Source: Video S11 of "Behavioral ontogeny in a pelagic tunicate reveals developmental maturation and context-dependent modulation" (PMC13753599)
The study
The authors film the planktonic tunicate Oikopleura dioica as larvae, juveniles and adults (inside or outside their filter-feeding house), track body points with DeepLabCut, and sort body postures over time into states with a hidden Markov model.

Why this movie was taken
It is an example clip of juvenile behavior that the model assigned to one state, called S11. Juveniles were wild-type, from a stock collected near Bergen, recorded 16-18 h after fertilization, untreated and unstained. Single panel, monochrome camera, infrared light (850 nm), no fluorescent marker. The arena is a circular agarose well with filtered sea water, 10 mm wide and 3 mm deep. Recordings were made at 30 frames/s; the playback speed of this clip is not stated and no clock or scale bar is visible in the first and last frames. Tracking calibration was 11.56 µm per pixel; whether it holds for this file is not stated. Several small dark objects are visible; the paper does not say which are animals.

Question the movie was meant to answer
What do the body, tail and path of a juvenile look like during this state?

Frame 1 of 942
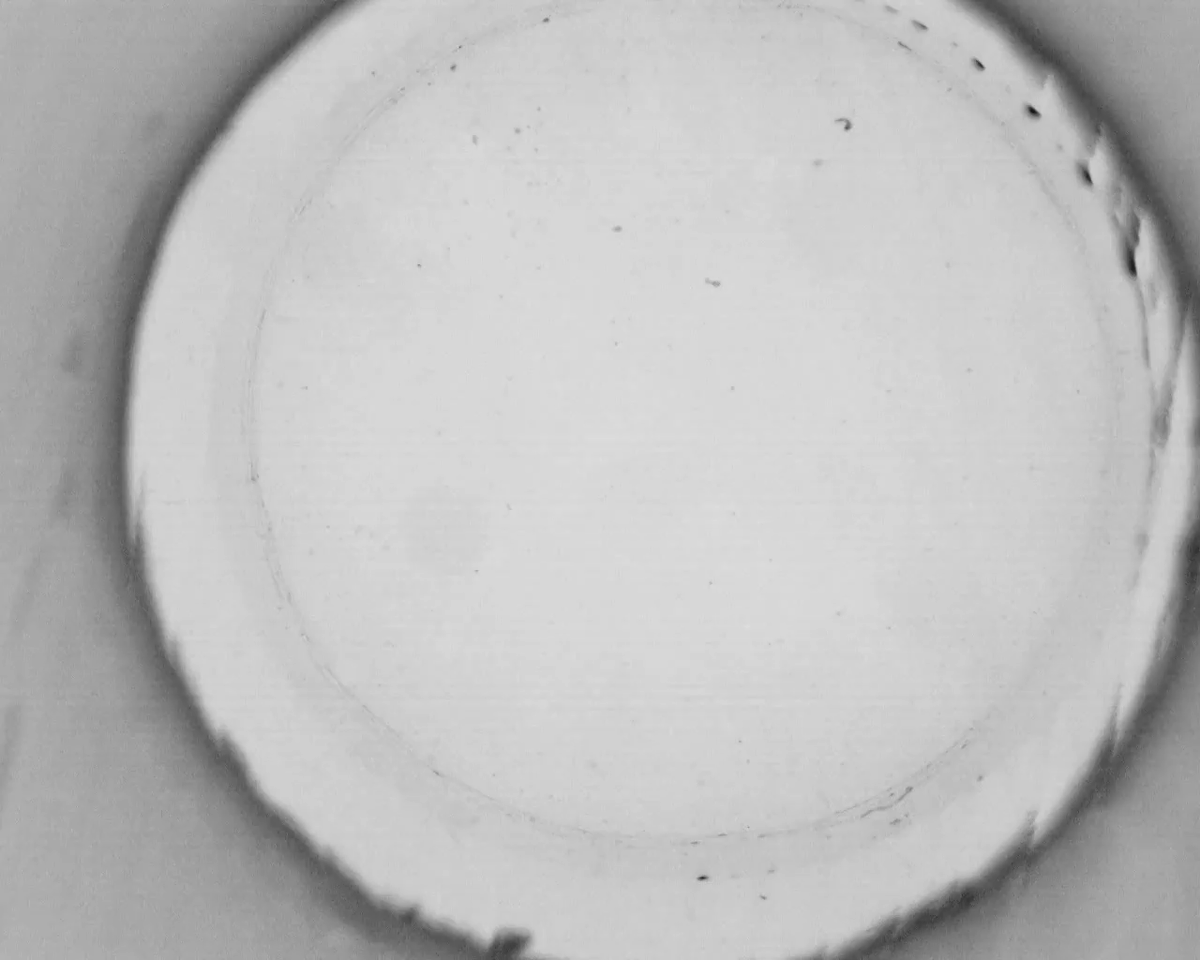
The system is a juvenile *Oikopleura dioica*, a tunicate with a compact trunk that holds the brain, pharynx and gut, and a muscular tail that persists for life. From other work, the tail contains a notochord flanked by a single row of large muscle cells on each side, driven by motor neurons of the caudal ganglion and nerve cord. Alternating contraction of the two sides sends bends along the stiff but flexible tail, while stronger contraction on one side curls it. At about this age the tail shifts its orientation relative to the trunk and the animal begins making filter-feeding houses, so the same motor system must serve both swimming and house-related movements. The experiment asks which posture and path characterise state S11.

The likeliest animal is a small hooked body in the open water of the well, away from the wall; its thicker, darker end is probably the trunk and the thin arc its tail. If the well's 10 mm width sets the scale, it spans a few hundred micrometres along its curve, plausible for a juvenile. A second, fainter elongated object nearer the centre could also be an animal; most other specks are probably debris. The hooked body is strongly bent now, but one frame cannot distinguish a held curl from one phase of a beat, or show whether it is swimming, drifting or resting.

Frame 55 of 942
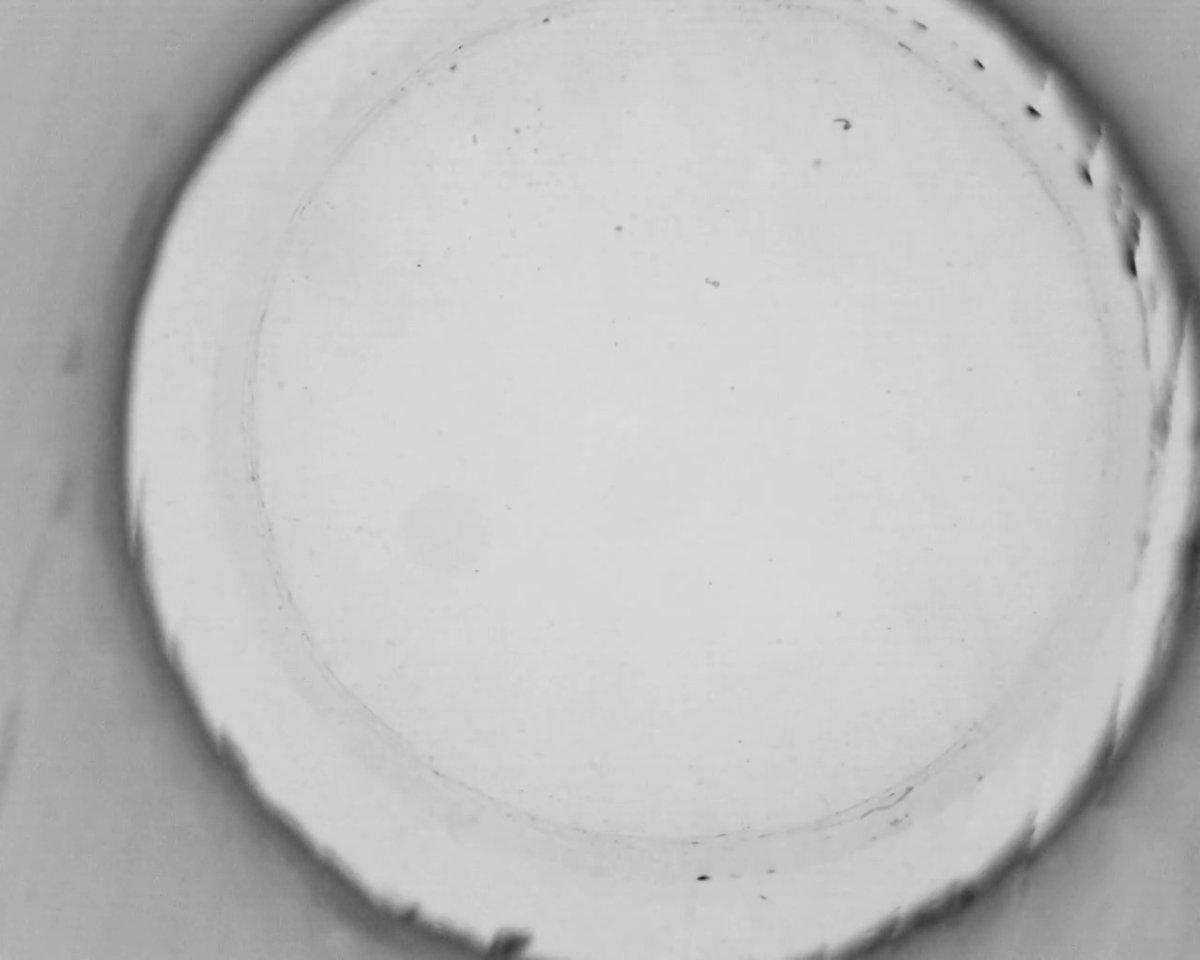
The juvenile neither swims nor beats its tail over this interval, about 1.8 s if playback is at the recorded 30 frames/s. Its hooked body keeps its place and orientation, and the curl eases by only about 10 µm in the first second or so before holding, which weakens the idea that the first frame caught one phase of a regular tail beat. The easing is near the resolution limit, but no fixed object in the well shares it, so it may be the tail settling after an earlier contraction.

The choice of the hooked body as the animal is secure on other evidence: in another clip of the same well from this study, the same body curls its thin arm nearly into a ring and uncurls it again. The thick end is therefore the trunk and the arm a working tail. Here the juvenile is resting with its tail bent, either passively or by steady one-sided muscle tone. In other work, newly hatched *Oikopleura* larvae beat their tails intermittently (PMC7921577), so a pause is not abnormal. The fainter elongated object nearer the centre stays put.

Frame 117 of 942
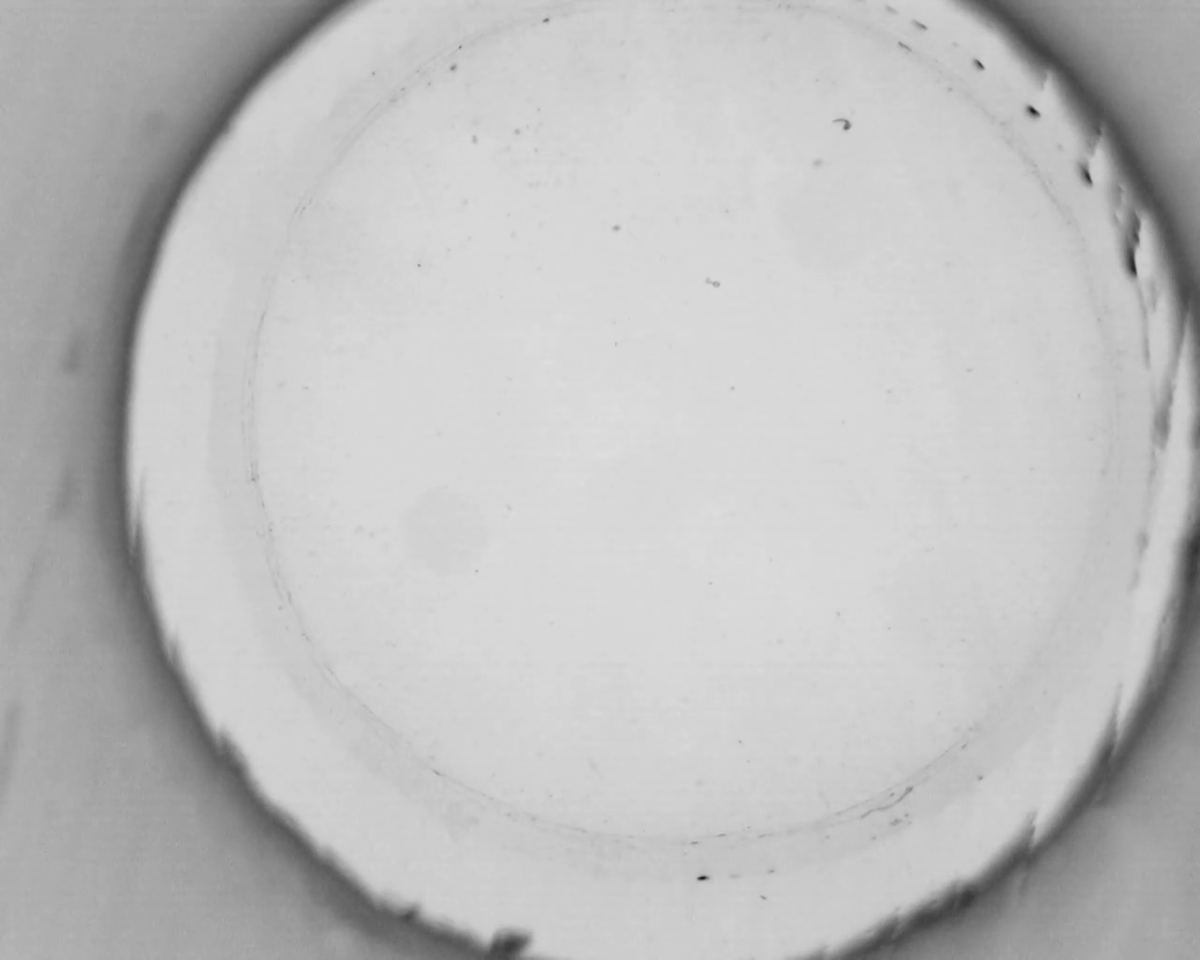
The juvenile again shows no swimming, tail beat or uncurling, so it has rested with a bent tail since the slight easing at the start, to about 3.9 s if playback is at 30 frames/s. Its swimming circuit is probably silent, and the bend is either passive or held by steady one-sided muscle tone.

A small speck in the upper middle of the well shifts by roughly 20-30 µm, wavering back and forth, and is probably carried by slow water movement. The juvenile does not share that drift, so its trunk is probably settled on the agarose, although the flow may differ from place to place. The fainter elongated object also stays put and is probably debris. So far the animal shows a hooked posture and almost no path.

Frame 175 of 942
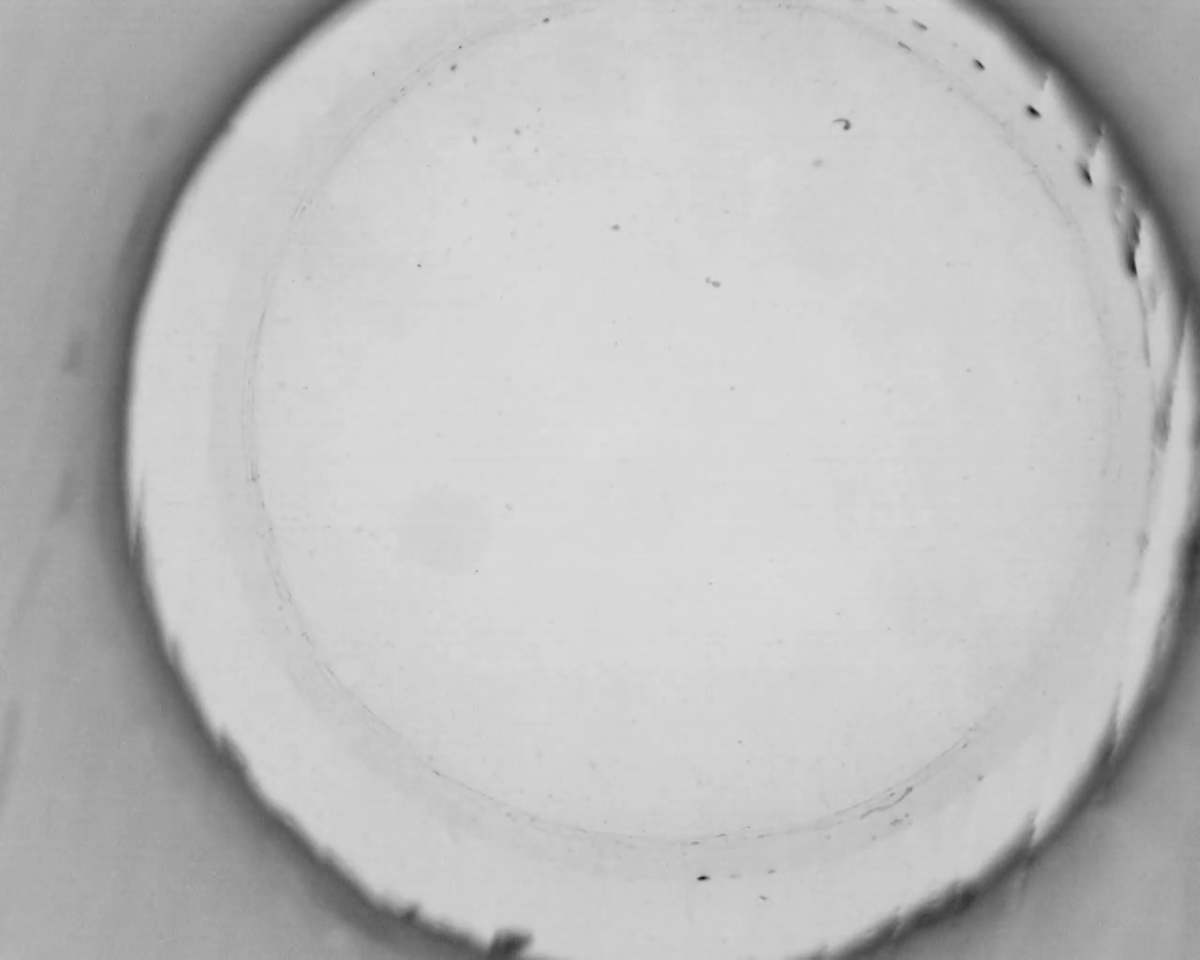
The juvenile flicks its tail once, at about frame 157 (5.2 s if playback is at 30 frames/s), and otherwise rests. Within 0.07 s the tail tip is drawn in toward the trunk by about 35 µm, and most of that bend is undone in the next 0.1-0.3 s, with no swimming. Fixed objects in the well do not move at that moment, so the flick belongs to the animal and not to vibration or flow.

A bend this quick is best explained by a brief contraction of the tail muscle on the side toward which the tail already curves, probably from a short burst in the motor neurons of that side. It lasts about as long as a single beat in one-day-old *O. dioica*, which beat about 6.5 times a second at 15 °C inside the house (PMC10688231), but no opposite bend follows. The animal is therefore alive and its motor system is working while it stays in place. The small speck in the upper middle of the well moves by no more than about 15 µm.

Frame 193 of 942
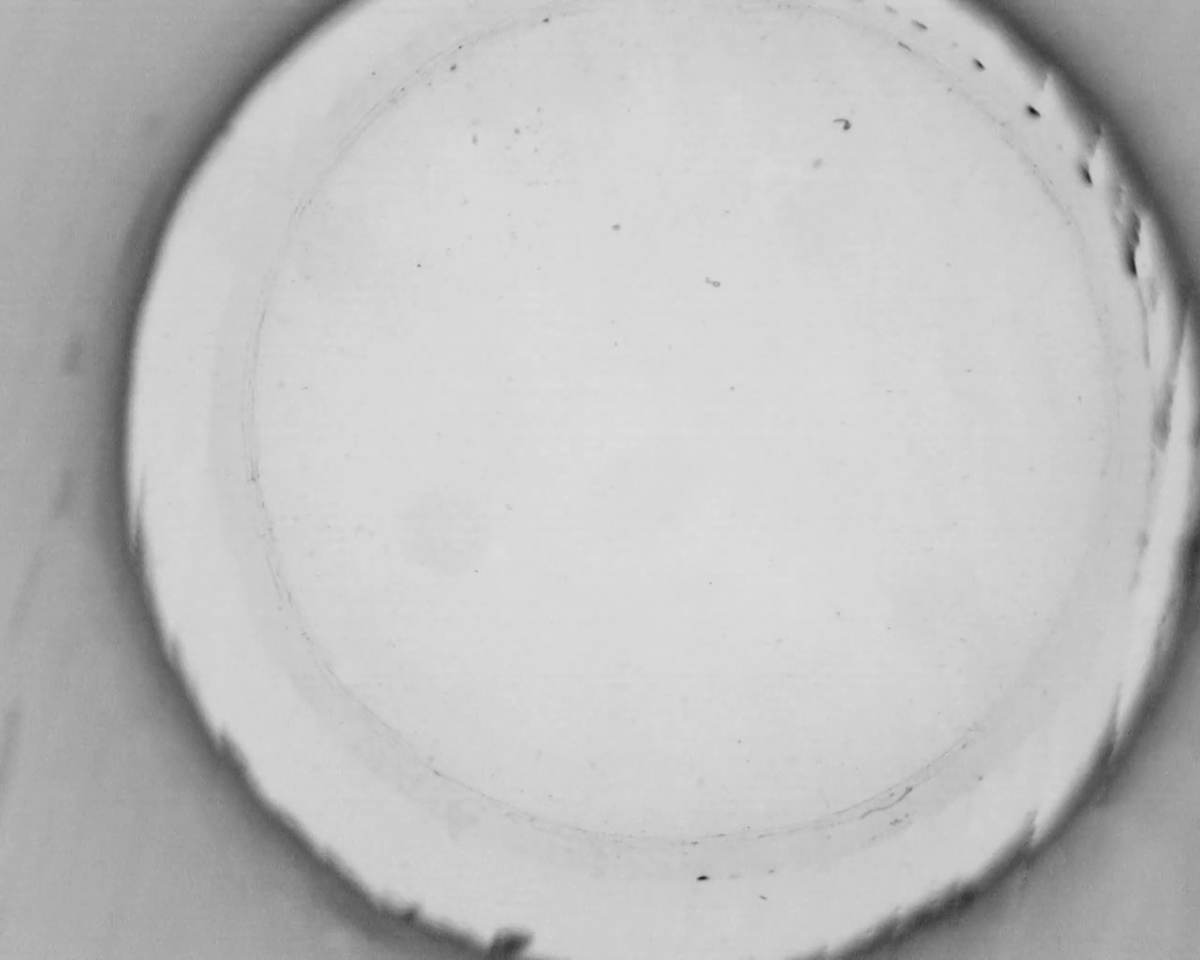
The juvenile is at rest again over this short interval (about 0.6 s at 30 frames/s, ending at about 6.4 s). Its tail has returned to the bend it had before the flick near frame 157, and the hooked body keeps its place. No opposite bend or train of beats follows, so that flick was an isolated contraction and not the start of a swimming bout.

The tail returns to a hook and not to a straight line, so the hook is its resting set here. That set could be passive or kept by weak steady tone on one side; the movie cannot separate these. The fainter elongated object nearer the centre is fixed.

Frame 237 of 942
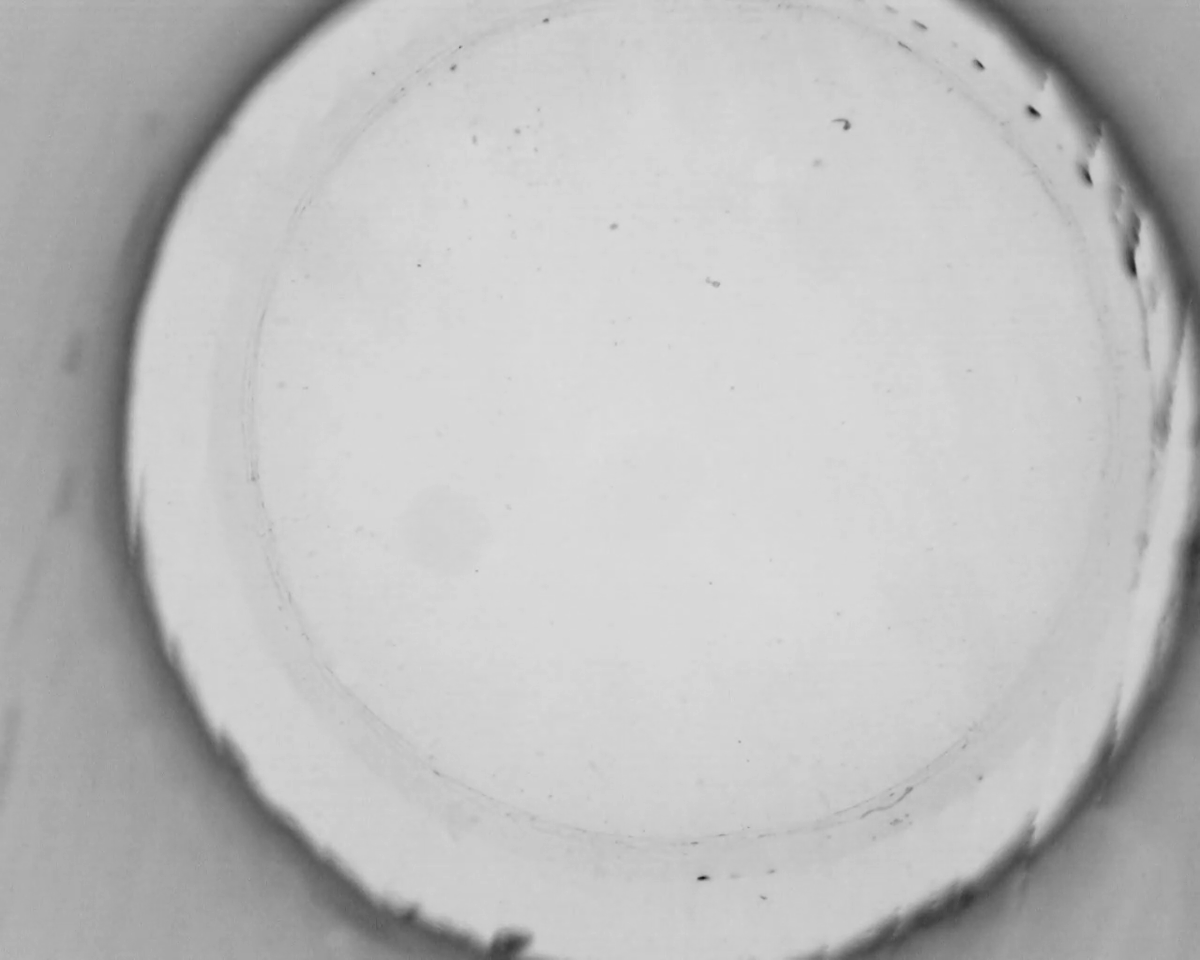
The juvenile neither swims nor flicks its tail here, and it keeps its hooked resting posture to about 7.9 s if playback is at 30 frames/s. About 2.7 s have passed since its one flick, so its motor neurons are probably quiet between isolated bursts, not driving a rhythm. The fainter elongated object also keeps its place and outline.

The small speck in the upper middle of the well moves by about 20-25 µm over roughly 1.5 s and begins to turn on its axis. From other work, tail-driven swimming in *Oikopleura* covers millimetres per second, so this creep is better explained by suspended material tumbling in slow flow. The juvenile stays where it is while the speck moves, as expected if its trunk rests on the agarose.

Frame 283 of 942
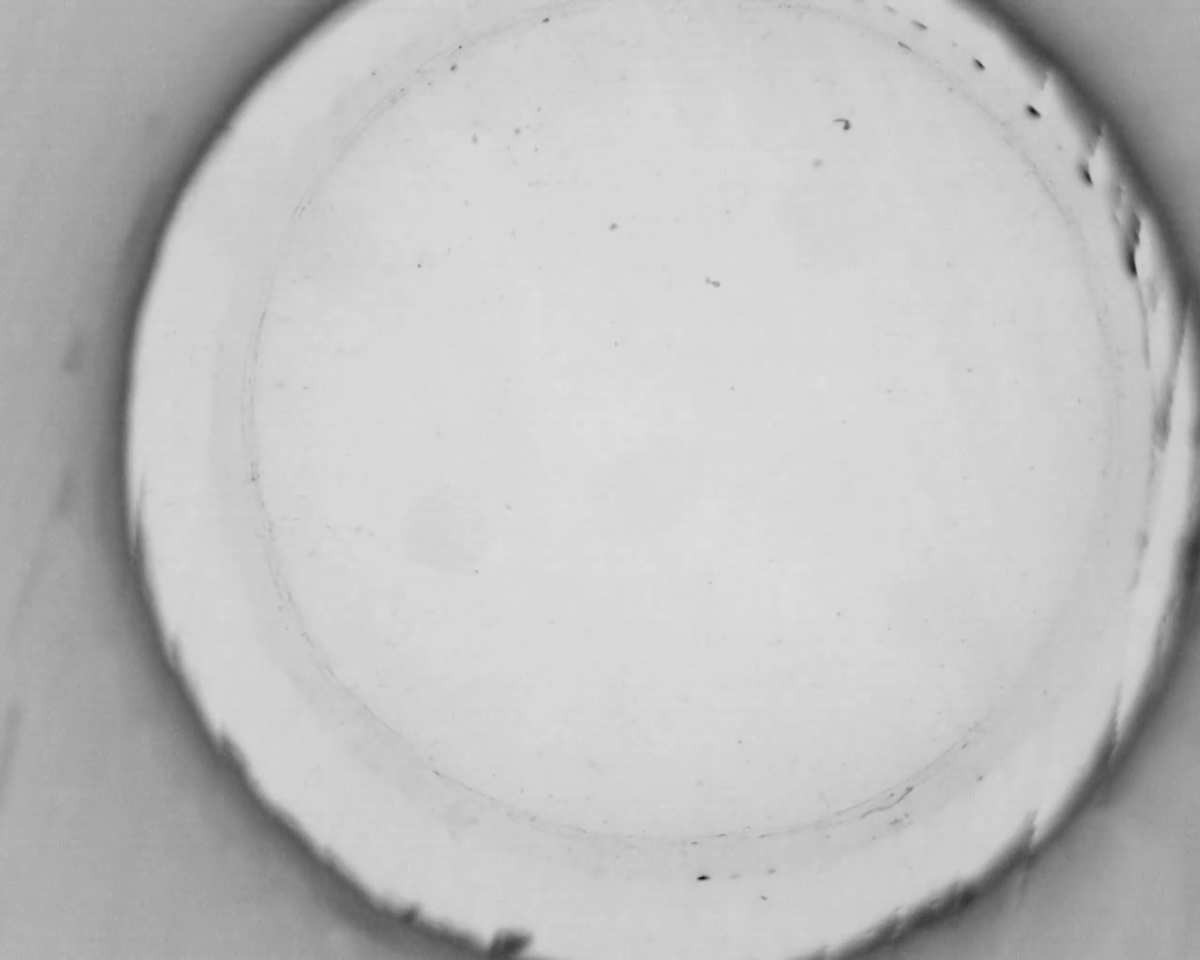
The juvenile keeps the same hooked tail, orientation and place, with no beat or flick, to about 9.4 s if playback is at 30 frames/s. Its tail motor circuit is probably between bursts, with the curl passive or held by steady one-sided muscle tone. The fainter elongated object is equally fixed.

The small speck in the upper middle of the well now barely moves, although it goes on turning slowly, so the flow carrying it is weak and uneven. On the evidence so far, S11 looks like a quiescent state: a bent tail, almost no path, and an isolated flick of the tail.

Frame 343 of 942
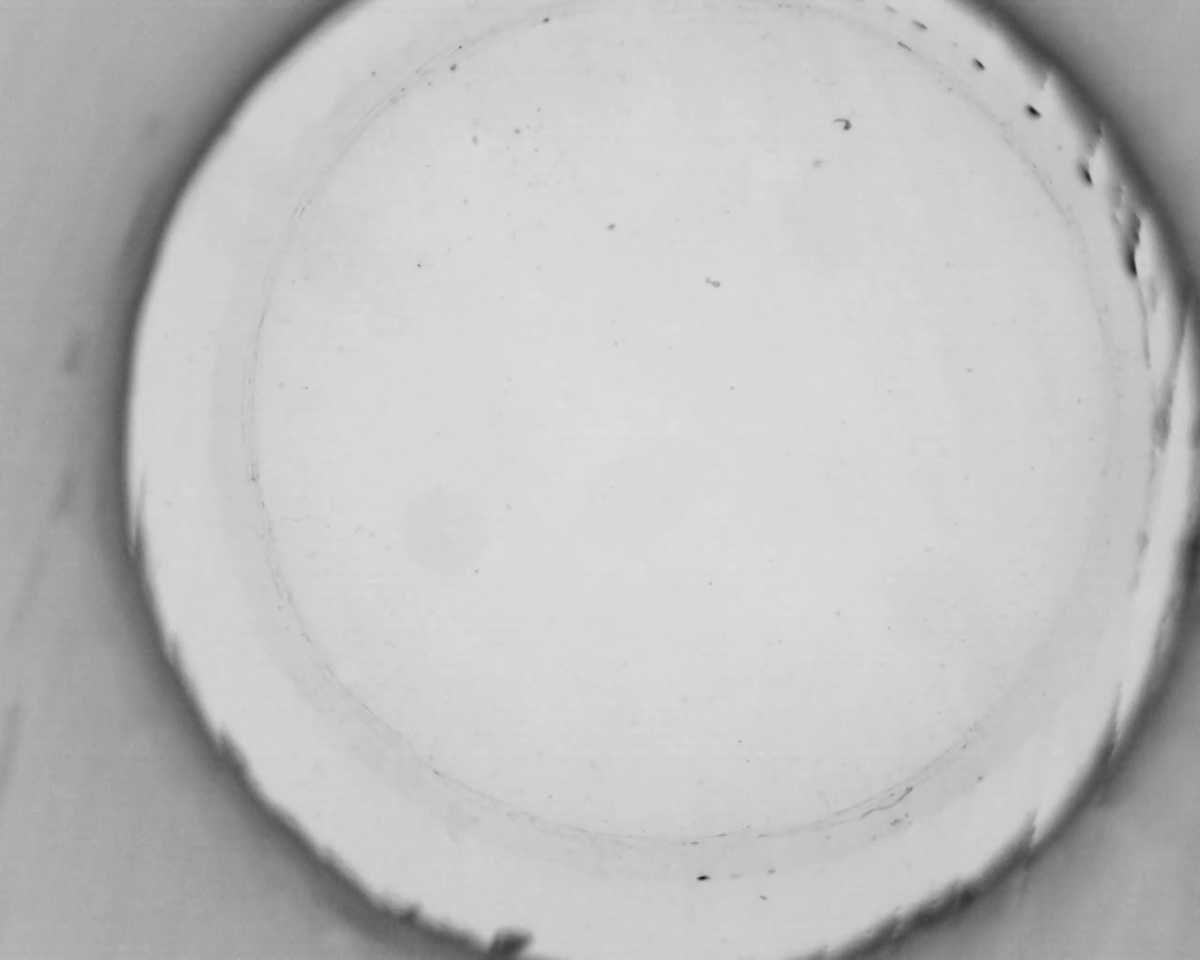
The juvenile flicks its tail a second time, at about frame 331 (11.0 s if playback is at 30 frames/s). The tip is drawn in toward the trunk by about 25 µm within 0.07 s, as in the flick near frame 157, and the last of the bend fades over roughly a second. Fixed objects do not move at that moment, and the animal does not travel.

The second flick bends the tail the same way as the first, about 5.8 s later, so the motor neurons of that side probably fire occasional isolated bursts during rest. The small speck in the upper middle of the well creeps about 20 µm over 2 s, which again fits weak flow.

The visible body is about 300-350 µm along its curve. A swimming animal in what is probably another juvenile clip of this study measures about 420-460 µm stretched out, so this tail is probably foreshortened or too faint at its tip. The thick end, roughly 100-140 µm, agrees with the 140 µm trunk reported for one-day-old animals (PMC10688231).

